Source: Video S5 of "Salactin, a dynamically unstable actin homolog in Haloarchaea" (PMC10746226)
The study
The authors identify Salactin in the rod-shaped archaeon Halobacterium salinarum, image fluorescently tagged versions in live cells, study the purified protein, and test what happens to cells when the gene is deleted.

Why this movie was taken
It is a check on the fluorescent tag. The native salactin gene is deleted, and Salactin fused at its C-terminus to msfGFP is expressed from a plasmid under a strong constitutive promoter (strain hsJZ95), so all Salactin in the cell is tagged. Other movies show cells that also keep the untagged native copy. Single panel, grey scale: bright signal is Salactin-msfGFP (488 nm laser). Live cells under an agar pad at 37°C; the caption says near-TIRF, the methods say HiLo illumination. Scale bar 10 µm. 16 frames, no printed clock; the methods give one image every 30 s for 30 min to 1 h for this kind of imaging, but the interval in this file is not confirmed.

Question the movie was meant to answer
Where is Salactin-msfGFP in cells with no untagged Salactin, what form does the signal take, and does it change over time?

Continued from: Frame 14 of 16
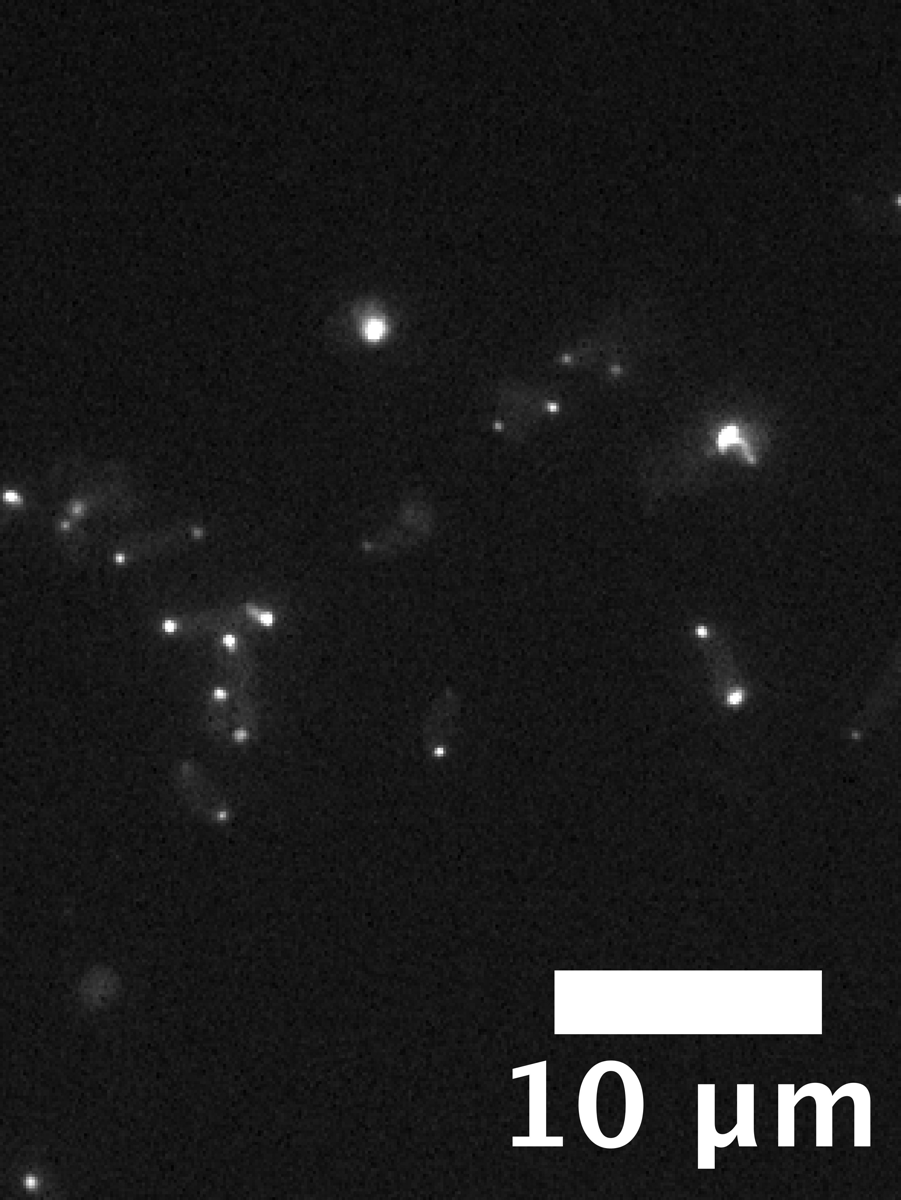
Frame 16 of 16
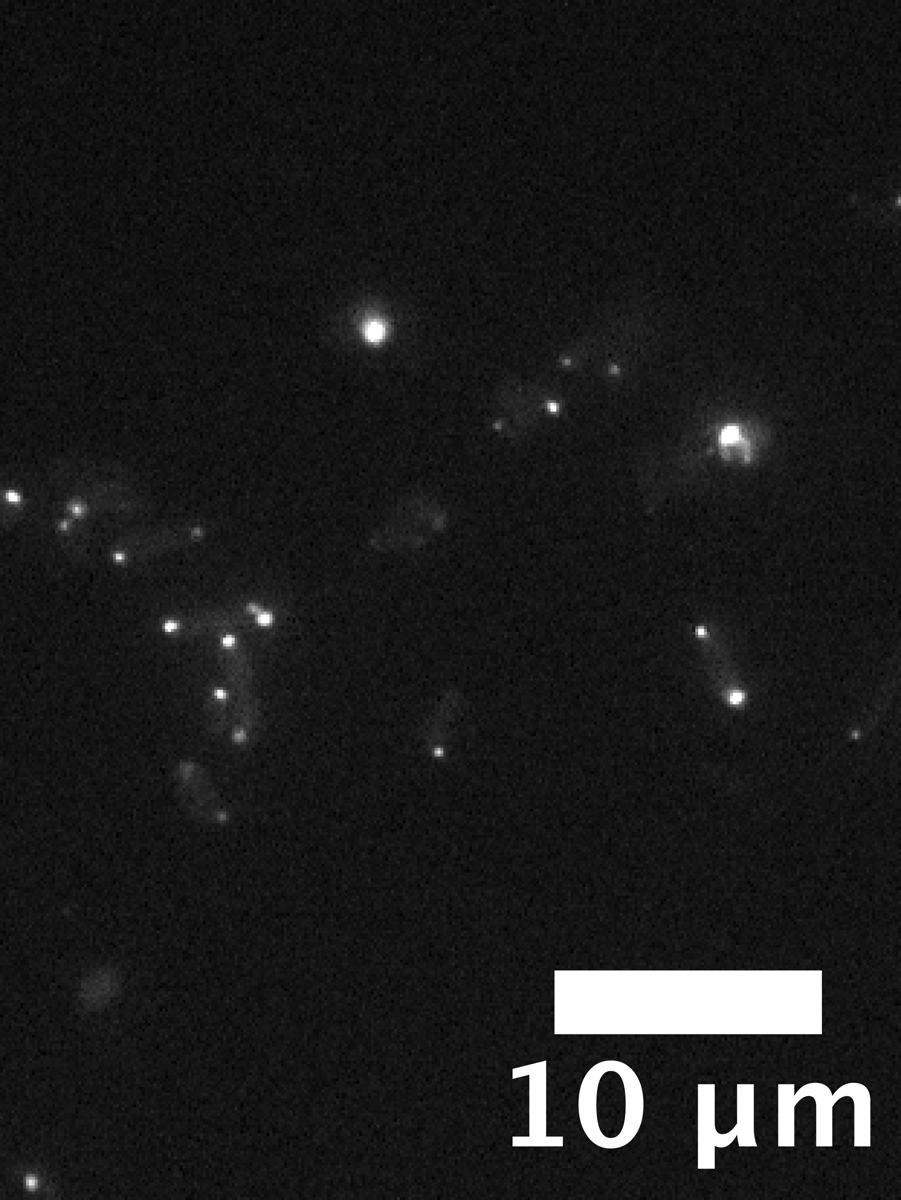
Salactin at the small poles is still exchanging at the end, and fully tagged protein has kept its polar pattern throughout. The squat cell's weaker focus brightens to about three quarters of its partner, then loses nearly half within one frame as the partner recovers. This repeated alternation fits polymers competing for a limited pool, though rocking could mimic it. The short rod below the cluster also shifts balance: its lower focus halves while signal gathers at the upper pole. The mid-field rod again turns diffuse with faint spots as it reorients, so it remains weak evidence.

The collapsed band does not re-form; its pole keeps a compact, round spot, so that loss of form was lasting, at least to the end of the movie. Other large assemblies bend without dispersing. The hairpin's arm folds back into a hook; the whole structure has dimmed by roughly a fifth since the start, much as many cell bodies have, so bleaching may account for it. The horizontal rod's inward extension swings further from the cell axis and ends as a small knob beside its polar spot, by curling, tilting or losing subunits.

Overall, the movie shows persistent polar assemblies, some fluctuating, some flexible, and one that collapsed. Constitutive expression may favour the largest, and the movie alone does not show that the tag preserves Salactin's function.

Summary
Salactin-msfGFP is divided between a dilute cytoplasmic pool and assemblies held mostly at the cell poles. As an actin homolog, it probably exchanges subunits between the two, though this movie shows only where the signal gathers. Over 16 frames (about 7.5 min if the interval is 30 s, which is unconfirmed), most polar foci persist and many change little.

Some small foci fluctuate. The squat cell's weaker focus peaks at frames 3, 10–11 and 15 and is low at 4–7, 12 and 16, while its partner tends to move the other way. In the left rod the lower pole leads in most frames, but the upper leads at 8–9 and 12 and narrowly at 1 and 6; between frames 9 and 10 the lower more than triples as the upper halves. Local assembly and disassembly would explain this. Slight rocking is a weaker alternative for the left rod, whose foci stay 3 µm apart and sharp.

The larger assemblies mainly change shape. The hairpin curls into a loop (frame 5), opens to a straight arm (7), closes into a ring (11–12) and ends as a hook (16). The horizontal rod's inward extension swings across the cell axis between frames 7 and 9 and ends as a knob (16). The hooked band bends until frame 13, then collapses within one frame to a compact spot that lasts to the end.

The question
The movie answers partly. Location is clear: without untagged Salactin, the tagged protein concentrates at poles from frame 1 to 16, often at both, above faint cytoplasmic signal. Form is mostly compact foci, with a few streaks, bands and one hairpin or ring that look like flexible filaments or bundles (frames 1, 5, 7, 12); resolution cannot count filaments. The signal does change over time: bending is the firmest change, while growth and shrinkage at small poles (frames 3, 4, 9, 10, 12, 16) and the band's collapse (14) are likely but not fully separable from tilt. No filament visibly extends steadily along a cell; the longest arm here reaches about 1.5 µm. In companion movies of this study, both sole-copy Salactin-HaloTag and msfGFP beside the native copy form thin filaments about 2 µm or longer reaching inward from a pole, so long filaments are within Salactin's reach, although one cell each is too few to judge the msfGFP tag. Functional rescue lies outside this movie.

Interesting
1. The hairpin's arm closes into a ring about 1 µm across and reopens while its base stays at the pole. The polymer may be unusually flexible, or bent by the envelope, and anchored at one end. I am fairly sure of the shape change, less of the anchor. Faster three-dimensional imaging, and persistence length measured on purified filaments, would test this.

2. The left rod, the squat cell and the band's cell shift brightness between poles in opposite directions (correlation about −0.6 to −0.7 within each, against about 0.1 on average between foci not paired as two ends of one rod). The poles may compete for limited subunits; models of a shared limiting pool predict such opposite swings [PMC9246132]. Other two-focus cells show it weakly or not at all. My confidence is moderate, because small changes in depth could mimic it. A second polar or membrane marker in focal stacks, or bleaching one pole and following both, would separate these.

3. A round cell low in the field, about 1.5 µm across, keeps diffuse signal without a distinct focus in all 16 frames. Its diffuse signal is about as bright as the dilute pool in rods that do have foci, so its Salactin may sit near the assembly threshold, or round cells may lack polar sites. Confidence is low, since it could be a rod on end or out of focus. Titrated expression with shape and focal-stack imaging would test this.

